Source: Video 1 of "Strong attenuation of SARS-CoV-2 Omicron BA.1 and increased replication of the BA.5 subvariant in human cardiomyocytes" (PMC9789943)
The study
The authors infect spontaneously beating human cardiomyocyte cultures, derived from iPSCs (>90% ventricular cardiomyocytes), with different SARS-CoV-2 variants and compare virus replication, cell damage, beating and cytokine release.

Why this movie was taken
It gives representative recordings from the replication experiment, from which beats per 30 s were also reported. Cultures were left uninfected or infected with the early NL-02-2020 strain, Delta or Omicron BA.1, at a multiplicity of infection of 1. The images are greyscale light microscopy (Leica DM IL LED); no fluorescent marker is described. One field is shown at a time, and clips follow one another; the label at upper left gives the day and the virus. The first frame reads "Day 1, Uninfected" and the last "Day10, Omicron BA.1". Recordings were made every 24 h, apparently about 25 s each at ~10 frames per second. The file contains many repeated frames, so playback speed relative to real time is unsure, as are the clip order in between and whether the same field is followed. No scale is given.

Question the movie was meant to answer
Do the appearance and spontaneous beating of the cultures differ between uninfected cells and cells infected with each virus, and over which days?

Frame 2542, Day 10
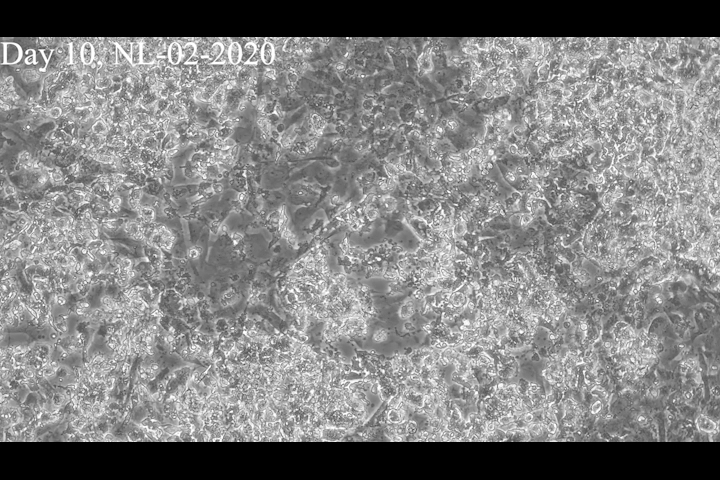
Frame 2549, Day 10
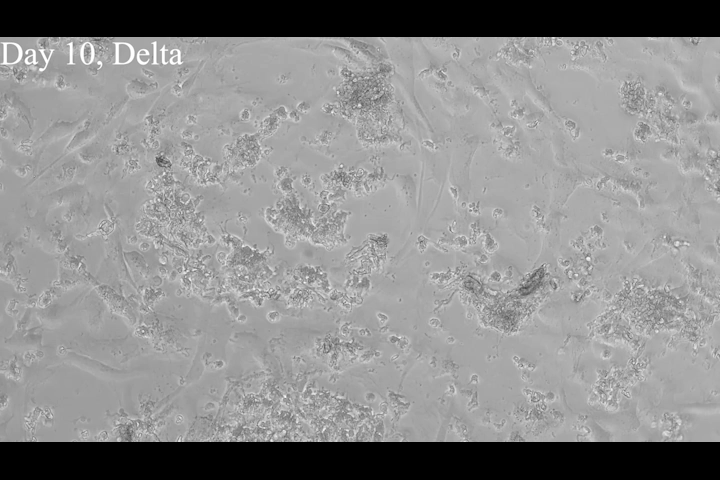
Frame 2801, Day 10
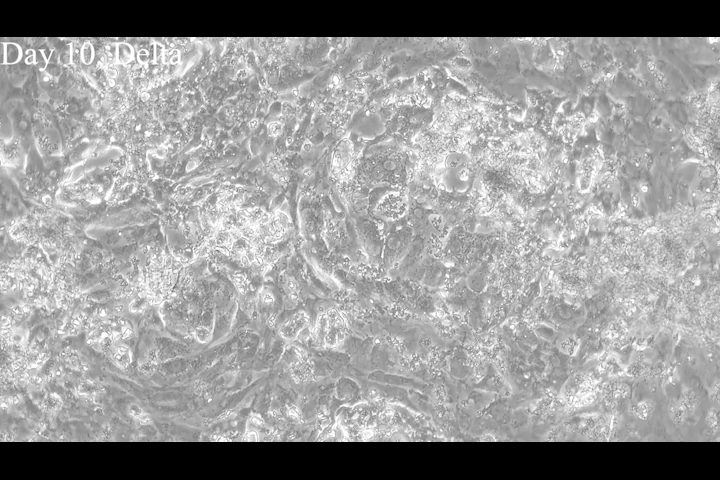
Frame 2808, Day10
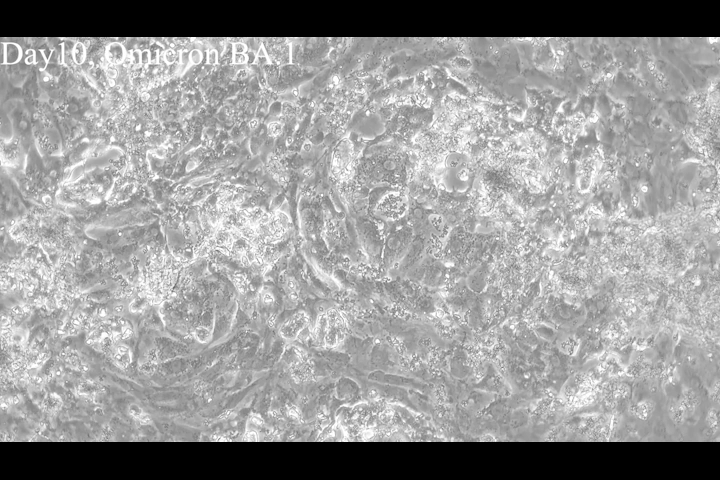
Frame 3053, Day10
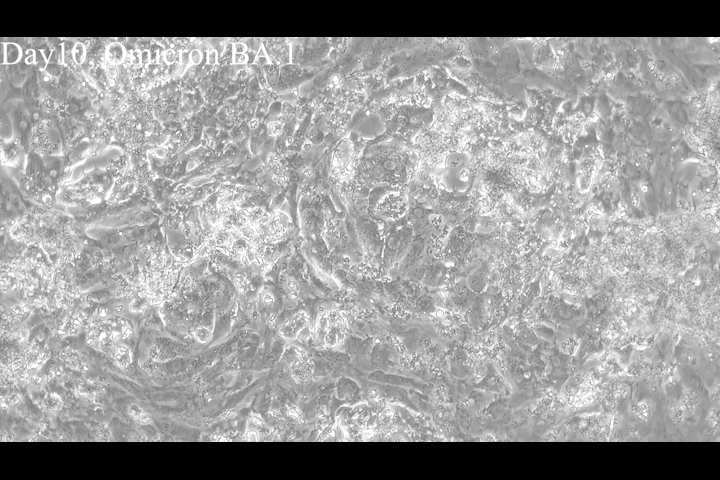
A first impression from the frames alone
A largely retained cell layer shows no beat: structure outlasts contraction. Seen: the layer remains mostly joined but no shared reversible displacement appears, while uninfected day 10 tissue beats about eleven times in a clip of similar length. Inference: in this condition mechanical silence is not explained simply by detachment, so pacemaking, excitation-contraction coupling or sarcomeres may fail in cells that are still attached, or the cardiomyocytes may be dead but not shed. In NL-02-2020 and Delta the day 7 fields had already lost both structure and beating, so only Omicron shows the two separated here.

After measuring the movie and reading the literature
Infected heart-cell layer stays but stops beating
In one film clip taken ten days after infection with Omicron BA.1, the heart-cell layer still covers the dish but shows no detectable beat; the paper already plots that zero, and the movie cannot say whether the remaining cells are alive, paralysed, dead or not heart muscle.

What the claim needs most cannot be tested: the movie has no viability, calcium, pacing or muscle marker, so why the beat stopped stays open.

The silence is real, in one clip of one field. Over the whole day 10 BA.1 field, 0 of 1125 small blocks move together with their neighbours; the same test finds 374 in the day 7 BA.1 clip. It is sensitive to small groups: in the day 10 NL-02-2020 clip it finds an island of nine blocks at the lower edge, with 13 peaks. Field-wide, uninfected day 10 tissue shows 11 clear peaks and one small one, and artificial shifts of 0.2 pixel in the BA.1 clip are recovered. Only every sixth frame was readable, so a lone twitch or a very small island could escape.

The field is covered, but coverage is only area. Low-structure area is about 1%, against 0.6% uninfected and 40% Delta, yet debris counts as structure and the surface looks granular.

Across both movies, 7 of 20 clips show no beating, and 4 of those 7 have at most 5% low-structure area: BA.1 day 10, NL day 7, BA.5 day 4 and BA.2 day 6. Three do not: both Delta clips and BA.5 day 6. At the strictest cut only BA.1 stays near 5%. BA.1 day 10 is thus the best-covered silent clip, but not a unique one; NL day 7, though covered, looks much more damaged, which partly favours the first reader.

I corrected an error. I had called NL day 10 silent and in conflict with Figure 1d. It is not: its local island agrees with the plotted value of about 13 beats and the phrase 'locally clustered'.

The source paper plots the BA.1 result: about five to six beats on days 6-8, zero on day 10, with damage called modest and delayed. Preserved BA.1 sarcomeres were imaged on day 3, while cultures still beat, so they do not show intact machinery on day 10. The supplementary damage images could not be displayed.

My best account (inference, 0.6) is a mixture of unshed dead myocytes, attached myocytes with broken sarcomeres or failed excitation, and non-contractile cells. Recovery of silent cultures in Figure 1d shows that some myocytes survive silence, but the NL island shows a minority suffices.

The nearest paper opened, PMC7881699, reports electrical failure without extensive cell death and falling force. What remains is one BA.1 day 10 example whose zero is already in print: ordinary.

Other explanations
(1) Mainly dead, unshed myocytes plus non-myocytes filling the field, 0.22. FOR: granular texture; flat spread cells. AGAINST: nothing testable in phase contrast. (2) Mainly living attached myocytes with failed pacemaking, coupling or sarcomeres (the reader's preferred idea), 0.10. FOR: silent cultures beat again in Fig. 1d (BA.1 MOI 0.1 from 0 to about 8; NL MOI 1 from 0 to about 13). AGAINST: recovery is described as locally clustered, and the NL day 10 clip shows it as a 9-block island, so a surviving minority suffices; the BA.1 MOI 1 curve ends at zero. (3) Beating elsewhere in the well, 0.05. FOR: NL day 10 beats only at the field's edge, so a slightly shifted view would miss it. AGAINST: Fig. 1d gives 0 for BA.1 day 10, n=3. (4) Frozen or undersampled clip, <0.02: slow drift continues through it and the same sampling catches beats elsewhere. (5) Culture ageing, <0.02: uninfected day 10 beats.

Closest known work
Nearest: PMC7881699 (opened, passages): SARS-CoV-2 in stem-cell-derived cardiomyocytes reduces beat rate, spike amplitude and conduction; electrical abnormalities 'significant even in the absence of extensive cell death'; force falls in engineered tissue with sarcomere disorganisation. Differs: earlier times, other virus isolate, electrode and force readouts. Left as new: only an Omicron BA.1 day 10 phase-contrast example, and its zero is already in PMC9789943 (source, opened). Also opened in passages: PMC8791272 (infection with interleukins disorganises myofibrils and ends beating); PMC8128284 (myofibril fragmentation in up to 20% of cells; functional collapse expected); PMC10829886 (contractility lower at 7 dpi, recovery trend at 28 dpi after mild or moderate dose); PMC8697769 (infection reduces survival; beating data concern a drug).

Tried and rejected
My own first conclusion that NL day 10 is silent and contradicts Fig. 1d: rejected after a whole-field search found a 9-block island with 13 peaks (first hint). The earlier field-wide beat threshold and cropped margin had hidden it, so BA.1 day 10 was re-tested over the whole field and stayed at zero. Raw frame differencing: dominated by codec ripple. Threshold crossings in Delta days 7 and 10 (1 and 2 'events'): no neighbouring blocks move together, so read as debris jitter. Grain ratio and orientation coherence do not separate beating from silent fields, so texture carries no health claim. Not possible: every recorded frame; supplementary images.

